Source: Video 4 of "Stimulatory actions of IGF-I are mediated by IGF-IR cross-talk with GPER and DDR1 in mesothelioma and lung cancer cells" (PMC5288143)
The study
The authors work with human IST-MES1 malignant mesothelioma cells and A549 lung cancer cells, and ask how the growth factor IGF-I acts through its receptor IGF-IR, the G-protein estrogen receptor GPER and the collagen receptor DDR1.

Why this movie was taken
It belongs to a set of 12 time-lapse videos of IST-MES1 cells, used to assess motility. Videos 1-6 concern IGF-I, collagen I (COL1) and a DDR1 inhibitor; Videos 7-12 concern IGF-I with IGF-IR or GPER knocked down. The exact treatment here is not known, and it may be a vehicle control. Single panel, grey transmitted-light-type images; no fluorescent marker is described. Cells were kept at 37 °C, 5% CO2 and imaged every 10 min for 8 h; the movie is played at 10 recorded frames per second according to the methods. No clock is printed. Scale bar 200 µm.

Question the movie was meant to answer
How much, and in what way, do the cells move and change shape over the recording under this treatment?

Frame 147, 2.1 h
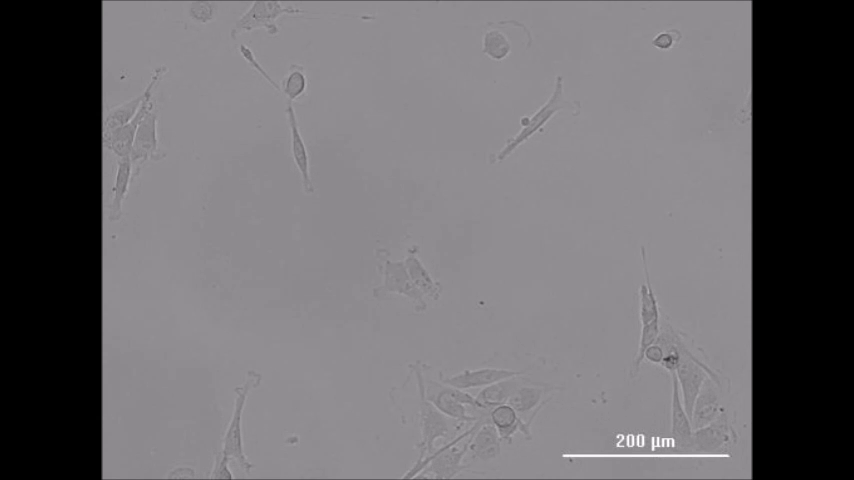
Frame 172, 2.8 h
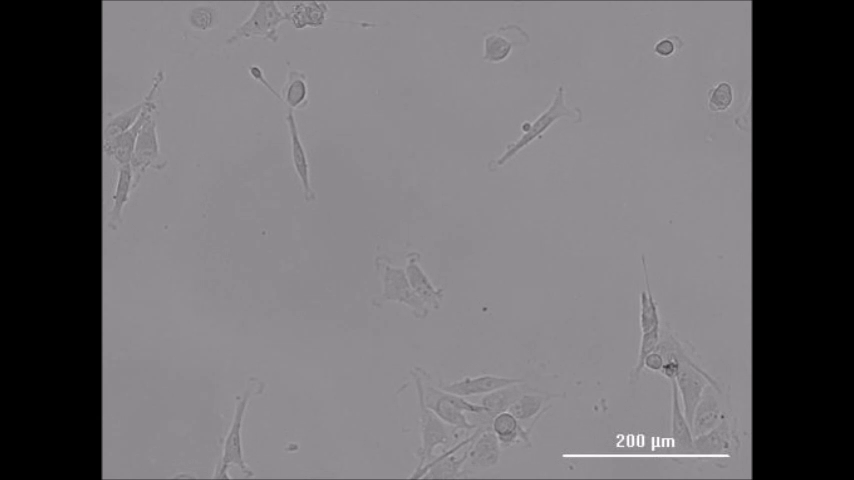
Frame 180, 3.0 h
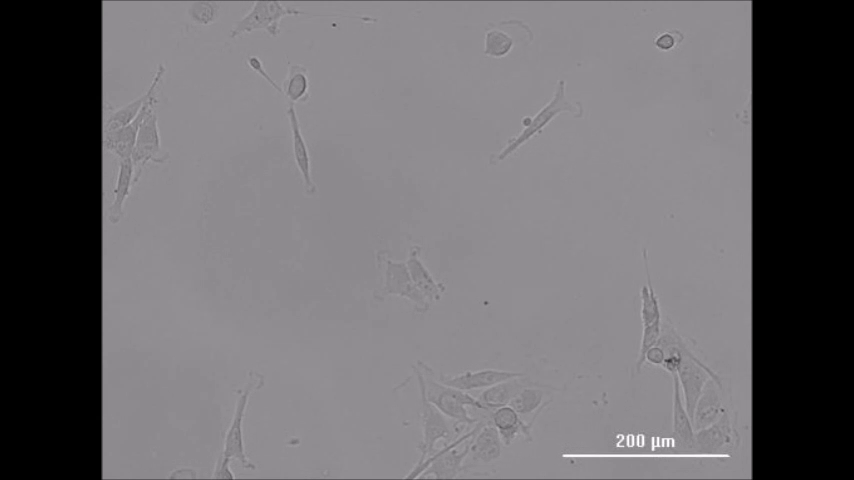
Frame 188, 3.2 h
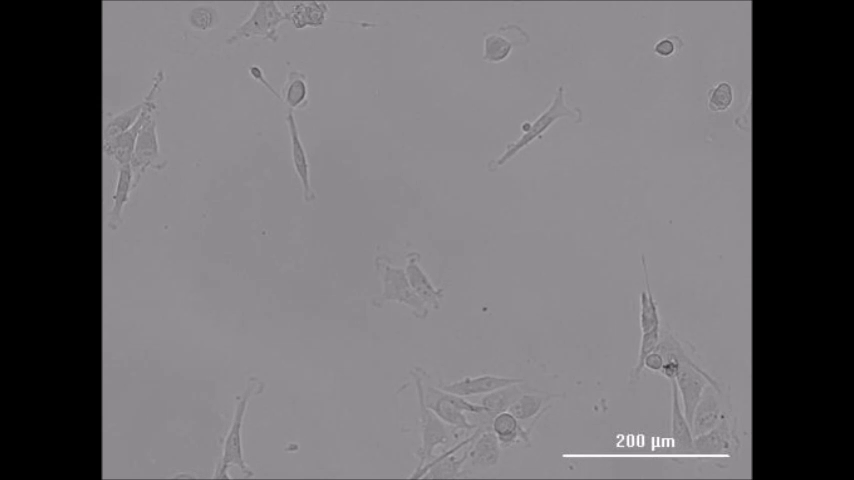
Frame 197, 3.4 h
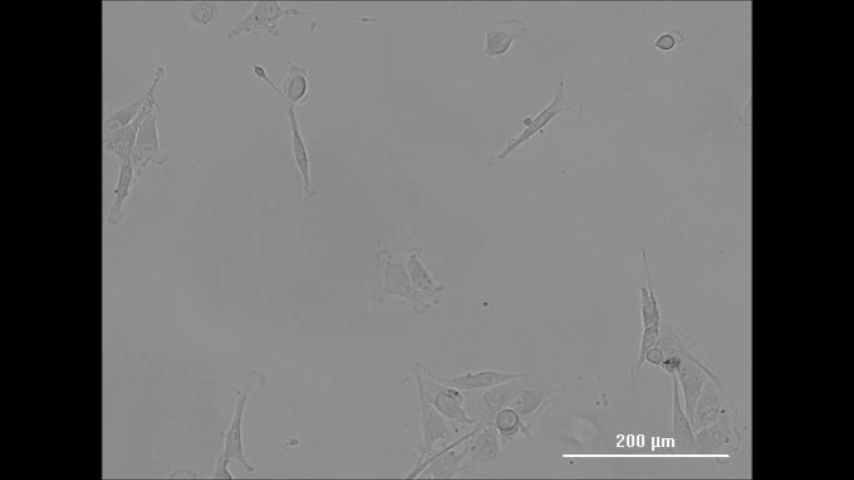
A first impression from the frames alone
An oval cell elongates and shows a flank sheet in the first view after its side tether snaps back. Seen: the tether is drawn in slowly between about 2.1 and 4.2 h. It is gone by 4.5 h, when a compact round body sits against the oval cell. In that same view the oval cell is longer and a thin sheet is clear along the flank the tether pulled on. Established: membrane tension can restrain protrusion in other cells. Inference: losing the tether may lower tension or return membrane and actin, allowing the sheet to form. Some lamella was already present before the collapse, so this order of events does not prove cause.

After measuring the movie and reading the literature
Snapping side cable exposes an already-spread cell sheet
In one cancer cell, when a long side process snapped back, the cell body jumped and turned, uncovering a thin sheet that was already there and whose outer edge moved little in that step.

The causal claim cannot be tested here: it needs cut and sham tethers, a tension or actin probe and seconds-scale images. A null from untethered cells for the later spreading was also not run. What follows rests on one snap in one cell.

An oval mesothelioma cell is joined at its lower-left pole by a thin process with a dark swollen end, close to where a spindle-shaped neighbour ends. The first reader saw the process vanish and, in the next view, a longer cell with a clear flank sheet.

The collapse is real and falls in one interval, frames 230 to 239; frames within a view are repeats. The swollen end moves about 51 um in that step, after shortening since early in the movie.

The dark body had been lengthening for hours: aspect ratio 1.26 to 1.66 before, 1.70 after; long axis 32.5 then 32.0 um. This meets part of the reader's own refutation test. Yet the whole outline does look longer just after, because its lower pole moves down while the apex stays.

The sheet is not new. A faint line on that flank is detected in 8 of the 11 views before the snap. At the snap the body jumps 6.6 um, against at most 1.1 um in any earlier step, near the tether axis, and turns about 15 degrees. The flank edge shifts 0.5-0.9 um and the apex 1.1-1.4 um, within the 1.5 um drift disagreement at that step. I infer that a loaded process let go and the body recoiled, unveiling a lamella mostly already there. Tension, ownership and a hidden fast retraction remain untested.

Against a purely passive account, the apex was flat for 10 views and then advanced about 9 um, mainly four to five views later; the flank advanced about 12 um. Retraction-induced or ordinary spreading could both explain this.

Video 1 gives one measured comparison: the body rounds, aspect ratio 2.60 to 1.35, moves about 16-17 um and lengthens again to 3.20. So immediate elongation was absent in that event. But a side process is present in the first view after release, which favours prompt protrusion there. A second Video 1 cell retracted and later spread (unmeasured). Video 2 showed no snap; Videos 3, 5 and 7 were only surveyed.

The passages read treat the videos as motility evidence and mention no tethers; Figure 9 gives chamber counts. The nearest opened paper shows rear retraction preceding protrusion in Dictyostelium; another links tension to limited actin assembly. Only a single ordinary instance remains as new.

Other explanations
1. Tether loss lowers membrane tension or returns membrane and actin and triggers the sheet (first reader): about 10% as cause of the change at the snap. For: apex flat before, both edges advance afterwards; side process in the first post-release view in Video 1. Against: sheet mostly there before; edge shift within error; main apical step 4-5 views later. Needed tests that cannot be run here: tension or actin probe, cut versus sham, seconds-scale images.
2. Ordinary spreading of a rounded cell, snap incidental: about 50% for the later advance. For: aspect ratio rises throughout. Against: apex did not advance in the 10 views before. Can coexist with recoil.
3. Retraction-induced spreading after tail release (known kind): about 35-40% for the later advance. For: order of events; two Video 1 cells spread or lengthen after release (one measured). Against: delay, tiny count, no sham.
4. The process belongs to the spindle or another cell: about 40%. It converges with the spindle tip and the round body merges there. This weakens membrane return, not a pull.
5. Drift, focus or splicing artefact: under 5% for the jump and turn; it cannot be dismissed for the 0.5-1.4 um edge shifts.

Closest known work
Nearest opened: PMC5863766 (passages), Dictyostelium: rear retraction can precede front protrusion and start migration. Same: retraction first, protrusion later. Different: amoebae, repellent cue, 1 s imaging; here one cell, a side process, and a sheet present beforehand.
PMC4900667 (passages), neutrophils: membrane tension is a long-range inhibitor of actin assembly; AFM tethers measure tension. Same: proposed tension-protrusion link. Different: no natural tether loss; nothing is measured here.
PMC10881163 (abstract only): fibroblasts abruptly retract a narrow trailing edge. Same: abrupt retraction. Different: sheet unveiling not addressed in the abstract.
Lead only, not found: retraction-induced spreading in fibroblasts (Chen, about 1979, from memory).
Left as new: only a single instance in IST-MES1 cells of recoil making an existing sheet easier to see; no new principle.

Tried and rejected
Whole-field registration was pulled by static borders, replaced by two local boxes. First crop missed the cell. Bulb tracks of a check used the bad registration, replaced by a check. Left-edge slopes before the snap rejected (halo lock). Centroids after view 28 in a check rejected (merging). Video 2 showed gradual tail thinning, not a snap. Not run: edge tracking of untethered cells in the same movie as a null for the later advance; drift correction of the Video 1 recoil; measurement of the second Video 1 cell.

